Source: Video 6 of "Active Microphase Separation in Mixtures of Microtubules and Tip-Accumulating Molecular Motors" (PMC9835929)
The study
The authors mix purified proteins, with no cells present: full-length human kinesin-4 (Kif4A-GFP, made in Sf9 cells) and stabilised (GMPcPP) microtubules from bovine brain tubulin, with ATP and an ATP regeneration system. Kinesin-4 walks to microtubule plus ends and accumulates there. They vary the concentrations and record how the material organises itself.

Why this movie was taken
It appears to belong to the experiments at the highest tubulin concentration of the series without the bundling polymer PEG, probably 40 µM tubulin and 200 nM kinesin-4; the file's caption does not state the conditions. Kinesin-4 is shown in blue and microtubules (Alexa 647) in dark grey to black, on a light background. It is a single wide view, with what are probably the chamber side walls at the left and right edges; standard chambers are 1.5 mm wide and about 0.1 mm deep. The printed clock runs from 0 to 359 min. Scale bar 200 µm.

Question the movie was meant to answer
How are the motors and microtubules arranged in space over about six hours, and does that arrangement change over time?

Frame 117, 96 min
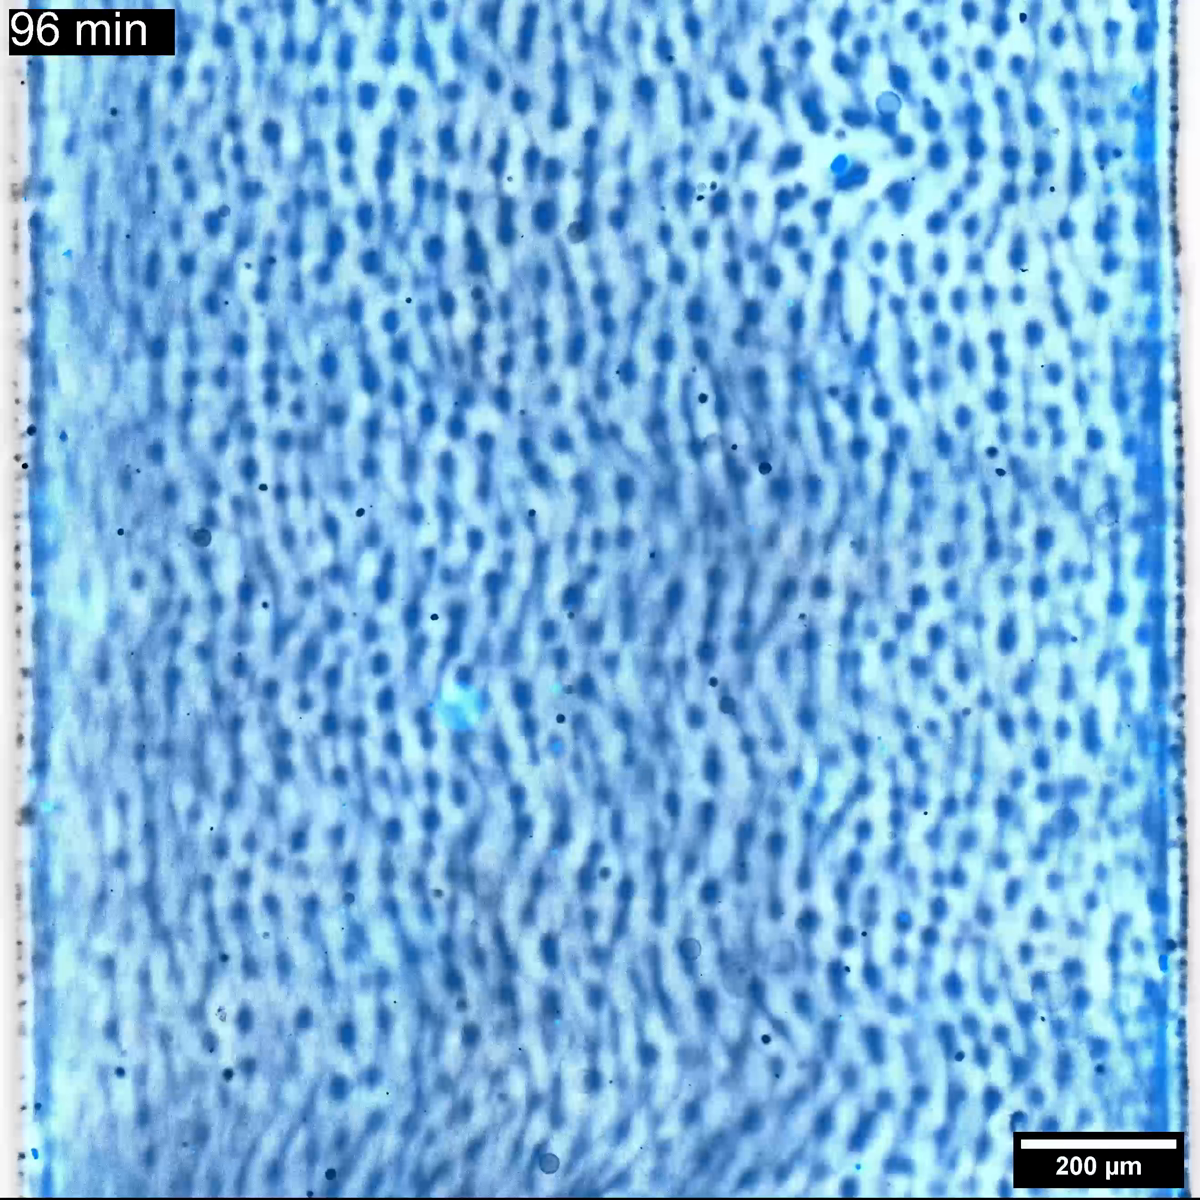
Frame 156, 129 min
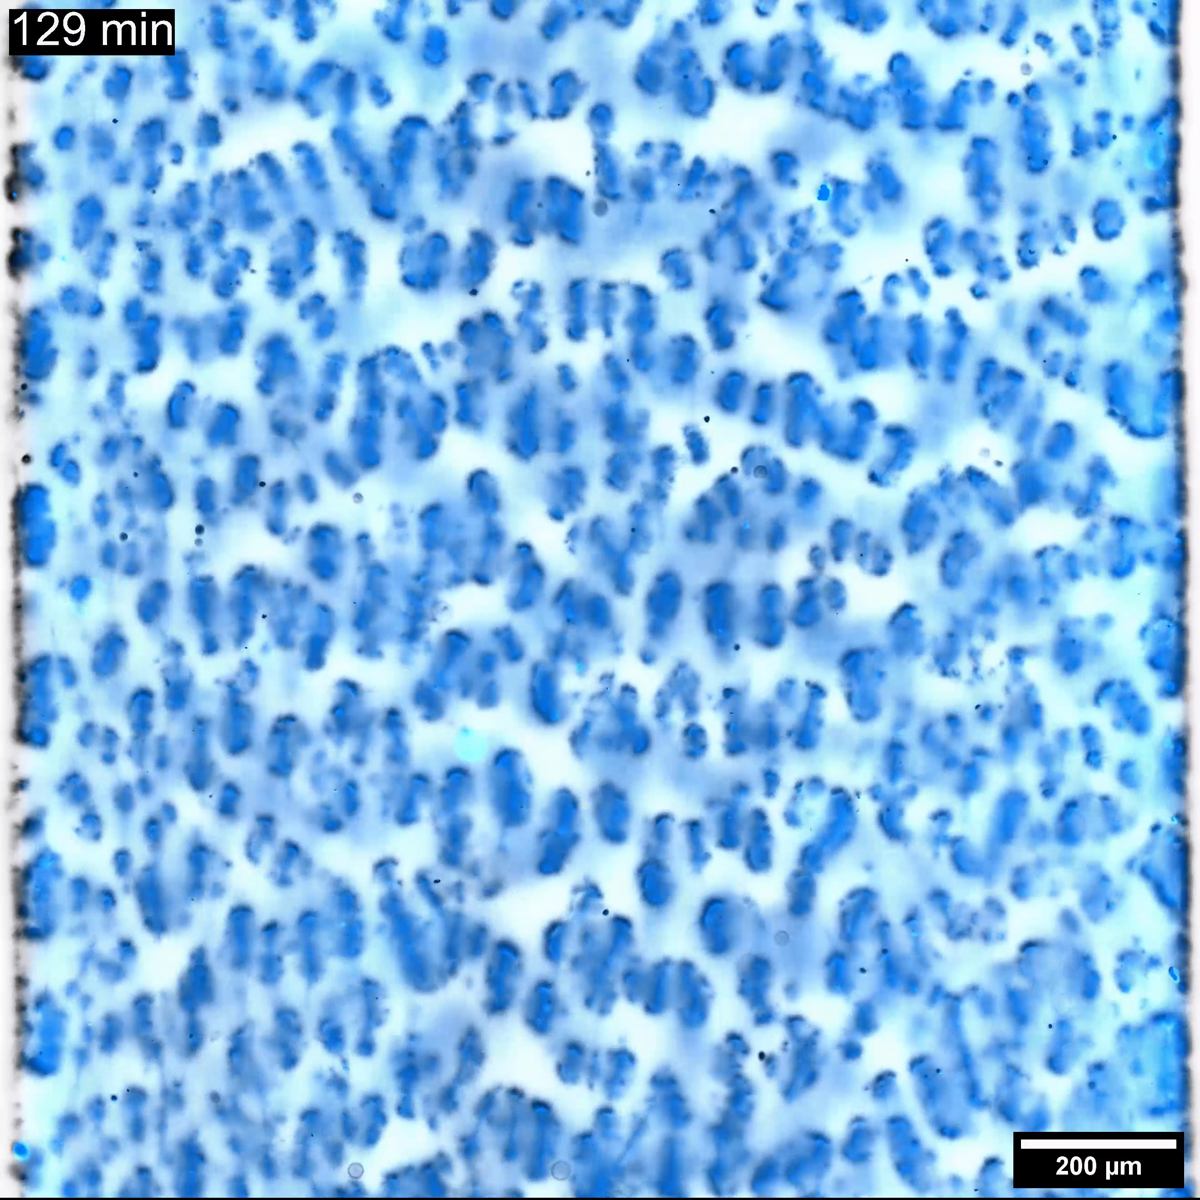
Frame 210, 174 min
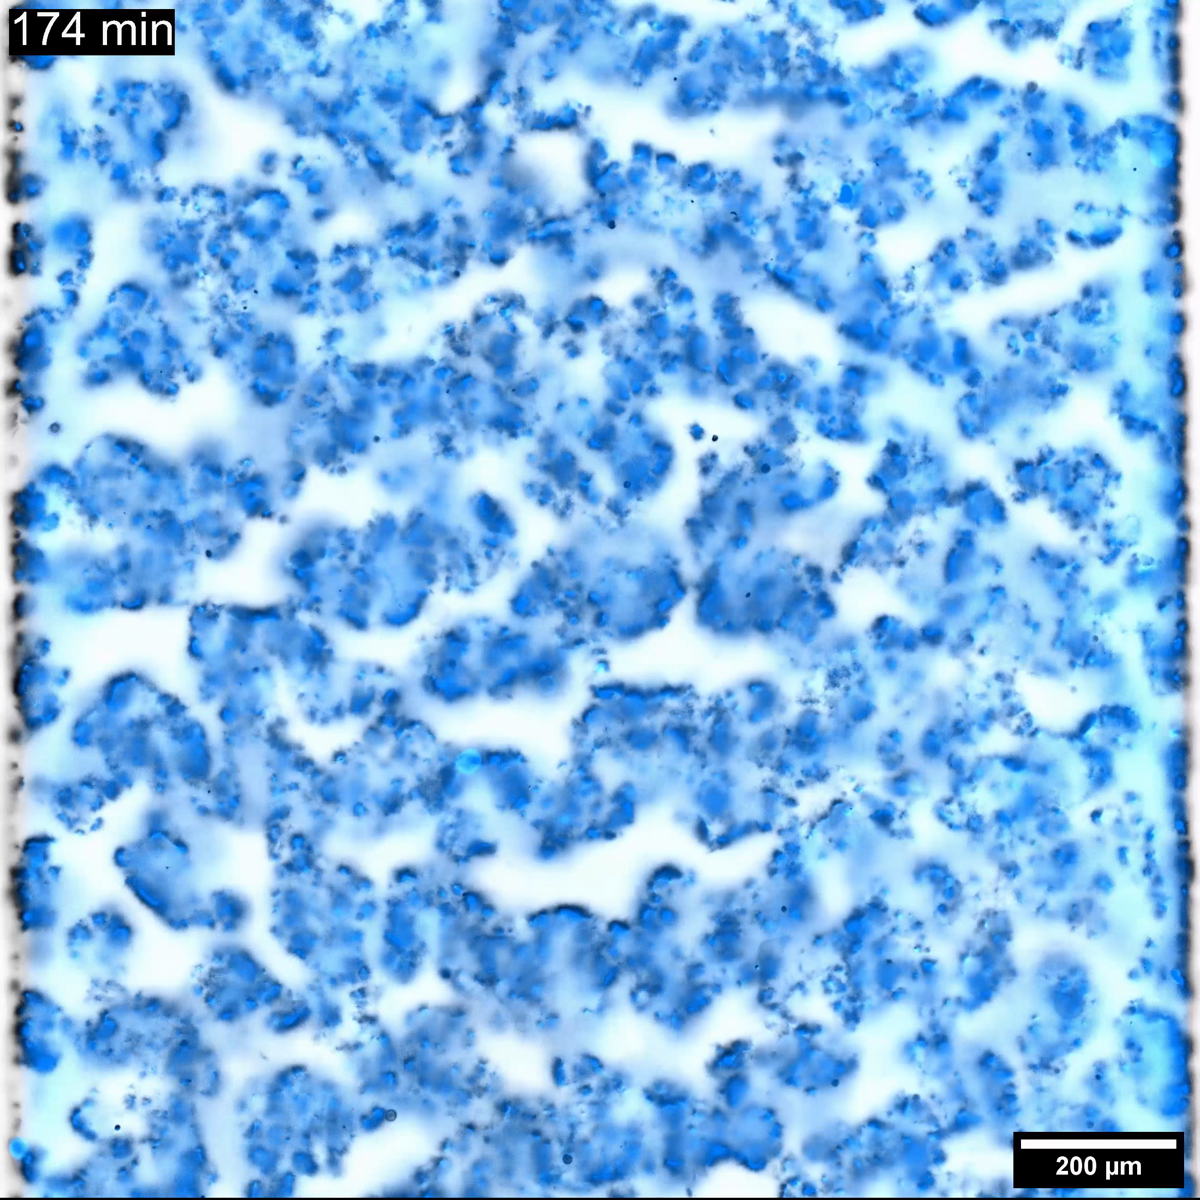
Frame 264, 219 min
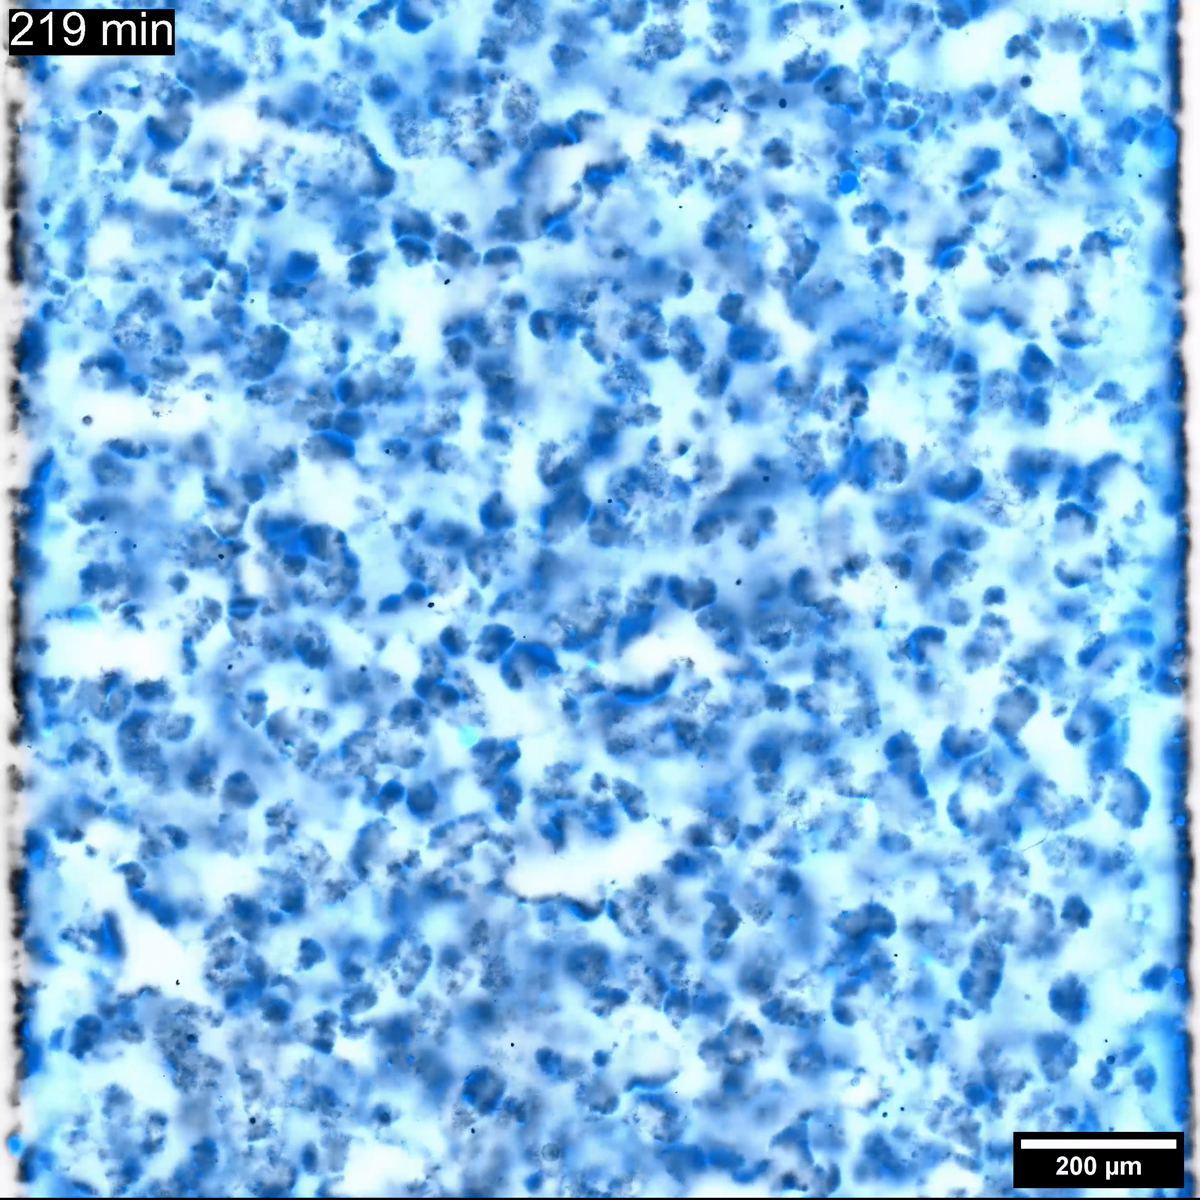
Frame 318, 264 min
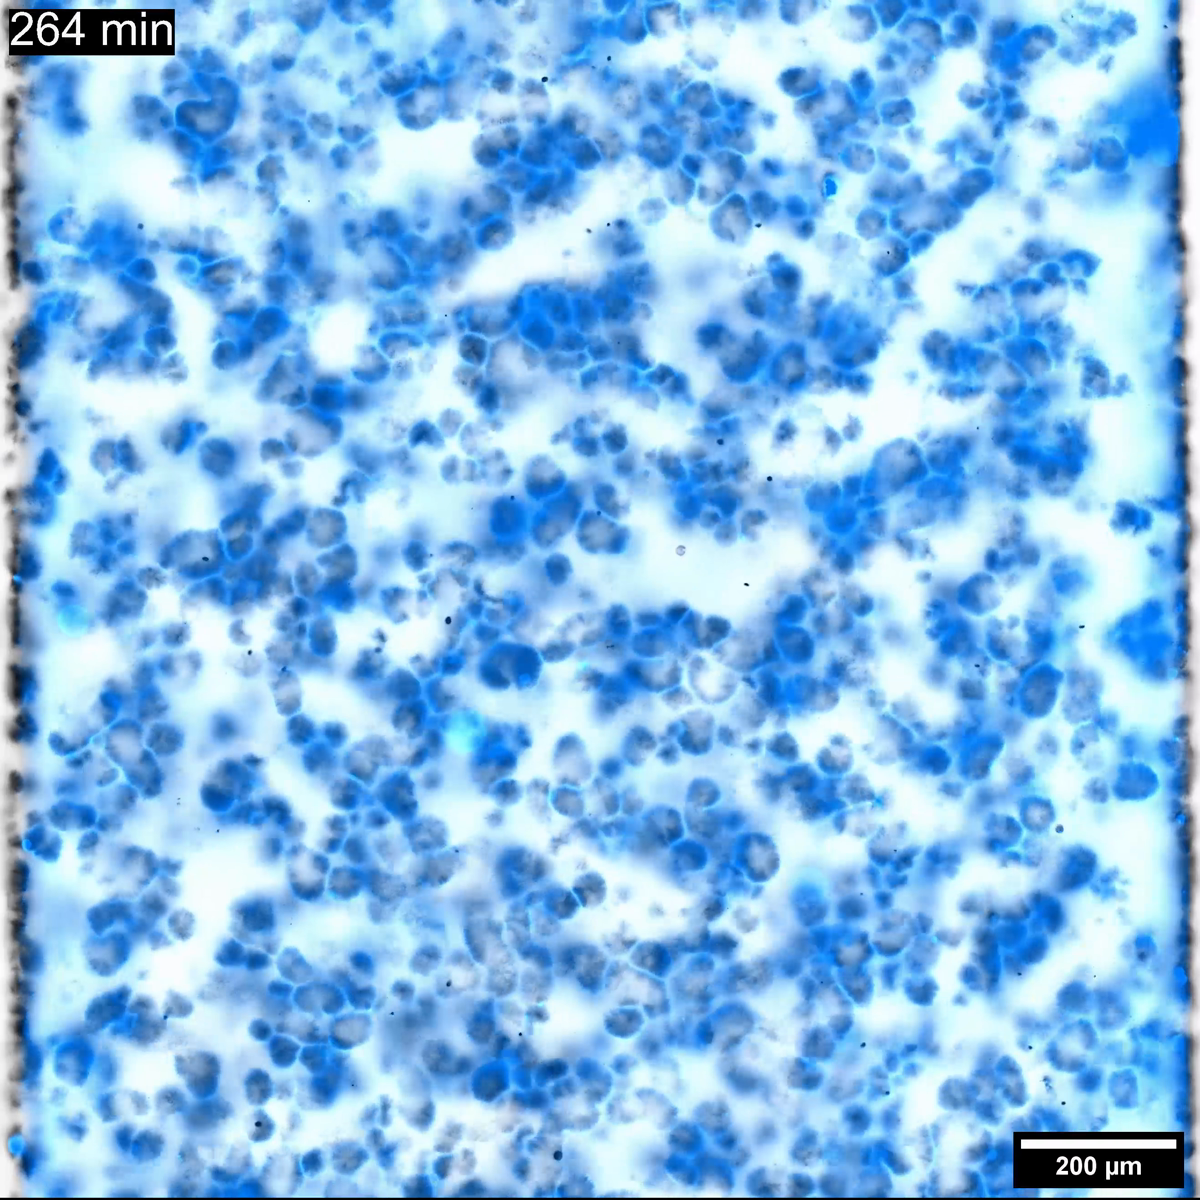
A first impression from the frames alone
Two successive rounds of contraction and re-spreading rather than one route to a final state. Seen: voids open as clumps merge (about 113-151 min), many fill or narrow as clusters fragment (about 189-236 min), new voids open and merge as compartments pull together (about 246-286 min), and several gaps fill again with small compartments and haze (about 317-354 min). The material in the two rounds differs, with clusters first and foam second. Inference: local contraction may build a motor-rich layered surface that then becomes extensile or unstable, so the material could alternate between the two modes while ATP lasts. Two rounds in one chamber are not proof of oscillation.

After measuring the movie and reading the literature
Motor–filament mixture clumps, spreads, clumps and spreads again
In one cell-free chamber of microtubules and kinesin-4 filmed for six hours, the empty gaps opened, mostly closed, opened again in all nine subregions and then partly closed in eight of the nine; why this happens, and whether it happens in other chambers, is untested.

Three tests that the mechanism needs could not be run: foam volume in depth, replicate chambers, and stress or ATP. The only comparable movie, Video 5, does not show the second contraction (0 of 1).

Within this single chamber the observation holds. Protein-poor gap area was zero at 108 min, near 9% at 162 min, under 4% at about 222 min, about 12% at 287 min and about 7% at the end. Nine of nine subregions show opening, closing and reopening; seven reopen wider than before, and eight show a clear late decline. The dip is weak in the microtubule signal.

In-plane movement agrees. Flow computed on local texture, so that gap contrast cannot easily drive it, converges until about 158 min, diverges until about 220 min, converges until about 285 min, then diverges; synthetic contraction and expansion gave the right signs. The second convergence is less secure: within dense regions alone it is not different from zero in its last part, and plain flow is uncertain in three of the later windows. Loss of sharpness does not explain the first filling, because sharpness peaks when gaps are smallest, although a shift of focal plane is not fully excluded. The late filling overlaps display-scale jumps. Second gaps overlap first ones only at chance, yet some grew from gaps surviving at the trough.

Alternation between contractile and extensile modes is not established. Condensates spread first; foam compartments gather second. For one condensate at 40 µM, the paper reports volume falling while surface area later rises, so roughening and perforation can enlarge the projected outline without re-expansion. That volume curve is nearly flat at about 165-190 min, however, and ends near 230-240 min. Video 5 supports the first round: its outline shrinks to about 160 min and then grows to 319 min, but it is cut by the field edge. At 10 µM the gel only shrinks. I prefer a one-way sequence of tearing, roughening, foam assembly, foam gathering and fraying, at about 60%. What drives gathering and fraying is inference, and settling under gravity is an open rival.

The source paper prints what appears to be this chamber at 150, 215 and 300 min (Fig. 7a), so the succession is visible in print, but the text describes only a change from envelopes to foam. The supplementary text was unavailable. Nine searches found no report of two rounds. What is left as new is the measured two-humped course in one chamber. Confocal volumes of the foam from 220 to 360 min in replicate chambers would decide whether the second gathering is true contraction.

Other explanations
(a) Repeated alternation of contractile and extensile stress while ATP lasts (first reader), ~15%. For: weighted divergence changes sign three times. Against: the units differ between rounds; condensate volume falls overall during the first re-spreading; extensile flow in the paper is seen mainly with PEG; two humps define no period. Untested: stress, ATP.
(b) Settling and flattening under gravity, ~12%. For: asters sediment in a 250 µm chamber. Against: does not by itself reopen gaps at 222-287 min. Untested: no depth data.
(c) Focus or display scaling, ~5% for the first three phases; a likely contributor to the fourth. Against: two humps with mean-normalised measures, sharpness peak at the trough, texture flow. Limit: the blur test mimics loss of sharpness, not a shift to another focal plane holding different material.
(d) Transport through the field, ~3% as main cause. For: kinesin signal in the left-edge band rises 96→135 and on the right falls 102→86, then recovers to 100. Against: 9 of 9 regions reopen.
Something else, ~5%.

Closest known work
Nearest, opened: PMC9835929 (source). Same: the chamber and the sequence condensates, roughening, foam, with the three states of the gaps visible in Fig. 7a. Left as new: the measured rise, fall, rise and partial fall of gap area, with matching reversals of movement, in one chamber.
PMC9388136 (passages): kinesin-14 HSET against kinesin-5 KIF11 gives contractile or extensile networks; no repeated rounds in the passages read.
PMC6018151 (passages): an actomyosin sheet contracts, then buckles; one round in the passages read.
Not opened, leads only: PMC7082124 (contractility reversal theory), PMC5615920 (when networks contract or expand), PMC4764591 (contraction in extract).
Nine of ten searches used; no report of two rounds found among openly licensed PMC papers.

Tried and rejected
Loss of sharpness as the cause of the first filling: rejected by synthetic blur and sharpness trend; a shift of focal plane is not fully excluded. Fixed display scaling: two humps remain with mean-relative cut-offs, but scaling may affect the last phase. Flow merely following gap contrast: repeated on normalised texture with controls. Second gaps as the first ones simply reopening: overlap at chance, though part of the trough gaps persist. Second round in Video 5: looked for, not seen; compared only full-volume frames in a similar view. Video 4 footprint: falls from 0.97 to 0.30 without re-spreading. Not possible here: foam volume, stress, ATP, replicate chambers.

